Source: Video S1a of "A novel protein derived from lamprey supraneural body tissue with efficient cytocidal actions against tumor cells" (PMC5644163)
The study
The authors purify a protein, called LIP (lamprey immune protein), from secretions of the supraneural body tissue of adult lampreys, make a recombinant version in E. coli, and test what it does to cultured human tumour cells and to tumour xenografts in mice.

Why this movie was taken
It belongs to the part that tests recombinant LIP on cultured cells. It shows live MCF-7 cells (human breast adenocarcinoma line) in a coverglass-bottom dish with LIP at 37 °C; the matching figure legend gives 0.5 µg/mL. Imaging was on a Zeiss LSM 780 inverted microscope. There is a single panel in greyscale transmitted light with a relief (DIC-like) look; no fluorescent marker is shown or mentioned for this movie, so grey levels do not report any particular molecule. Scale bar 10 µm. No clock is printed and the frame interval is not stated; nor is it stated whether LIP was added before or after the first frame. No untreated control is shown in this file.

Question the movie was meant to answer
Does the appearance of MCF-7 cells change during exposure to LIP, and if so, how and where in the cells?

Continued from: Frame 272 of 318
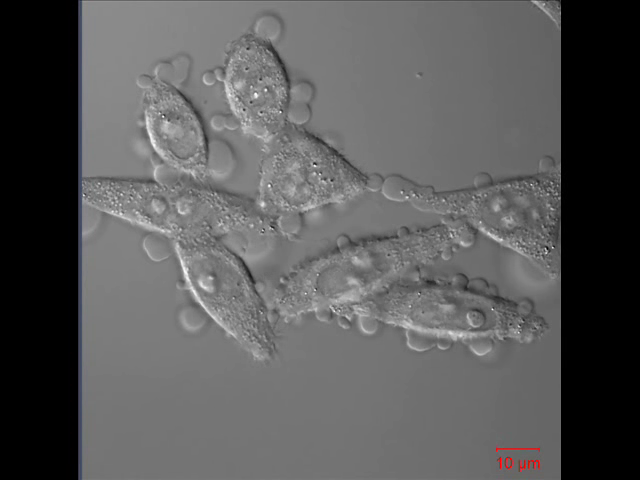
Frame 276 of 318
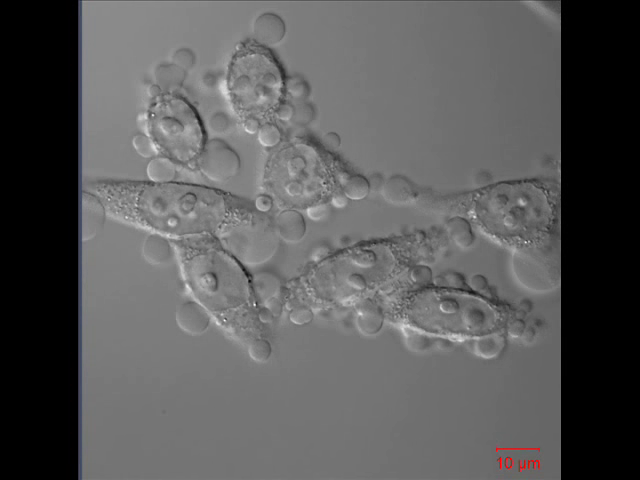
The cells carry more, and probably larger, membrane blebs over their upper surfaces than the glass-level view showed, so cortex–membrane failure is not confined to attached margins. In one step, nuclear envelopes sharpen while hairs and surface granules blur. Focus therefore rose, and the narrower cell profiles need not mean shrinkage. The horizontal cell's first dome is now crisp at about 13 µm, and the upper-left cell's lower-flank bleb is about 9 µm. Both probably grew, although a section nearer the bleb's middle also looks wider. The many blebs around the upper-right and triangular cells may be new or newly in view.

The spindle's tip bleb, about 5 µm, is crisp again and the upper fringed cell's end bleb is clear, so neither had retracted; the earlier blur and apparent shrinkage were probably focal.

Rounded bodies now lie plainly inside continuous nuclear outlines, supporting nucleoli, without obvious nuclear fragmentation. Granules stay beside the nuclei while the domes remain clear, as expected for membrane lifted by fluid. LIP pores fit, but remain unproven.

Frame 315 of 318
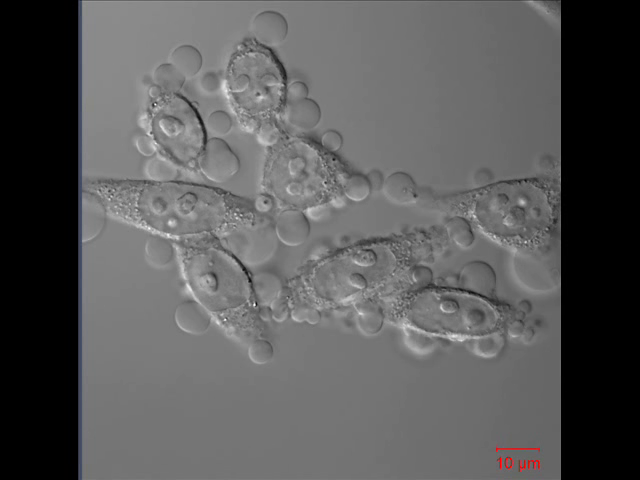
The cells still bleb, but strong expansion is confined to a few sites where membrane keeps separating from the cortex. On the lower fringed cell's upper edge, one bleb grows steadily from about 4 to 8 µm, while the neighbouring buds become less distinct, probably absorbed or overlapped by it. On the upper-left cell's top bleb, only the outer lobe inflates, from about 5 to nearly 7 µm. The upper-right cell's top bleb and the bleb between the triangular and horizontal cells each widen by about 1 µm. Most others hold their size, supporting local control by membrane supply or cortical attachment.

A slight early focus change sharpens some blebs and blurs others, including the horizontal cell's first dome, so those are not clear growth or loss. The changed shapes of nuclear bodies in the upper cells may also be focal.

No bleb visibly bursts, nuclei keep their size, and cell bodies stay attached. LIP pores feeding water entry would fit this progressive injury without gross rupture, but cytosol pushed from the body could also fill these blebs, and without an untreated control the cause remains unproven.

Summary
An adherent MCF-7 cell keeps its shape because its actin cortex holds the plasma membrane against internal pressure, while ion pumping limits water gain. Times are frame numbers only, since the interval is unknown, each recorded image is held for six or seven frames, and recording appears to have paused at several steps. The cells start smooth and spread (frame 1). Several contract into ridged shapes over a thin attached margin (13–43), then refill almost the same footprint (44).

From 44 to about 188 some nuclei slowly widen: the lower fringed cell's by roughly a fifth across its short axis, the right-hand cell's by about 15%, others less. Blebbing begins at about 101–107, when membrane lifts off the cortex of the horizontal and then the right-hand cell as clear domes. It reaches the fringed cells by 176 and the upper-left cell by 188. By 232 it involves all but the triangular cell, which probably joins by 253. Through 315 most blebs persist and some enlarge, with no visible bursting, clear retraction or nuclear fragmentation. Cell bodies stay attached, though focus shifts make late changes in their profiles hard to judge. LIP pores admitting ions and water could drive this; weakened cortical attachment could too.

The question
The movie answers this partly. The appearance of the cells clearly changes: the plasma membrane forms smooth, granule-poor blebs at cell tips and edges, unevenly between cells (frames 132, 232 and 315 against frame 1), and some nuclei widen before and during this. Nuclear outlines and nucleolus-like bodies also become plainer, but focus explains at least some of that. The blebs point to failed membrane–cortex attachment.

The movie does not show that LIP causes this. There is no untreated control and no known time of addition, and the early contraction could reflect handling. The study's companion movie shows K562 cells also blebbing under LIP, but it too has no control. In later work LIP killed MCF-7 cells far more than non-tumour MCF-10A cells [PMC6537362]. The present movie shows neither LIP binding nor pores, and cannot establish membrane leakage or cell death.

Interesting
First, the contraction and refilling before blebbing (frames 13–44) could be osmotic shrinkage with volume recovery, or an early toxin response. I am confident of the shape change but not its cause. Vehicle-only addition with continuous volume imaging would separate these.

Second, blebs behave differently even on one cell: by 315 one on the lower fringed cell has doubled, and one lobe on the upper-left cell has inflated, while most others hold their size. Local membrane supply or cortical attachment may set growth. Cells injured by other pore-forming toxins also bleb through calcium-dependent actomyosin contraction, which may confine the damage [PMC6420883], so the blebs could be partly a defence. I am moderately sure of the difference, less of the reason. Imaging labelled actin, ezrin and membrane in three dimensions, with and without myosin inhibition, would test it.

Third, nuclear widening starts before the first bleb and is strongest in two cells. Much of it survives the focus drop at 182, so I am moderately confident it is not only focal. It fits swelling as ion balance fails, but nuclei flattening on the glass would also look wider. Nuclear volume from labelled z-stacks, alongside a membrane-impermeant dye and osmotic protectants, would test it.

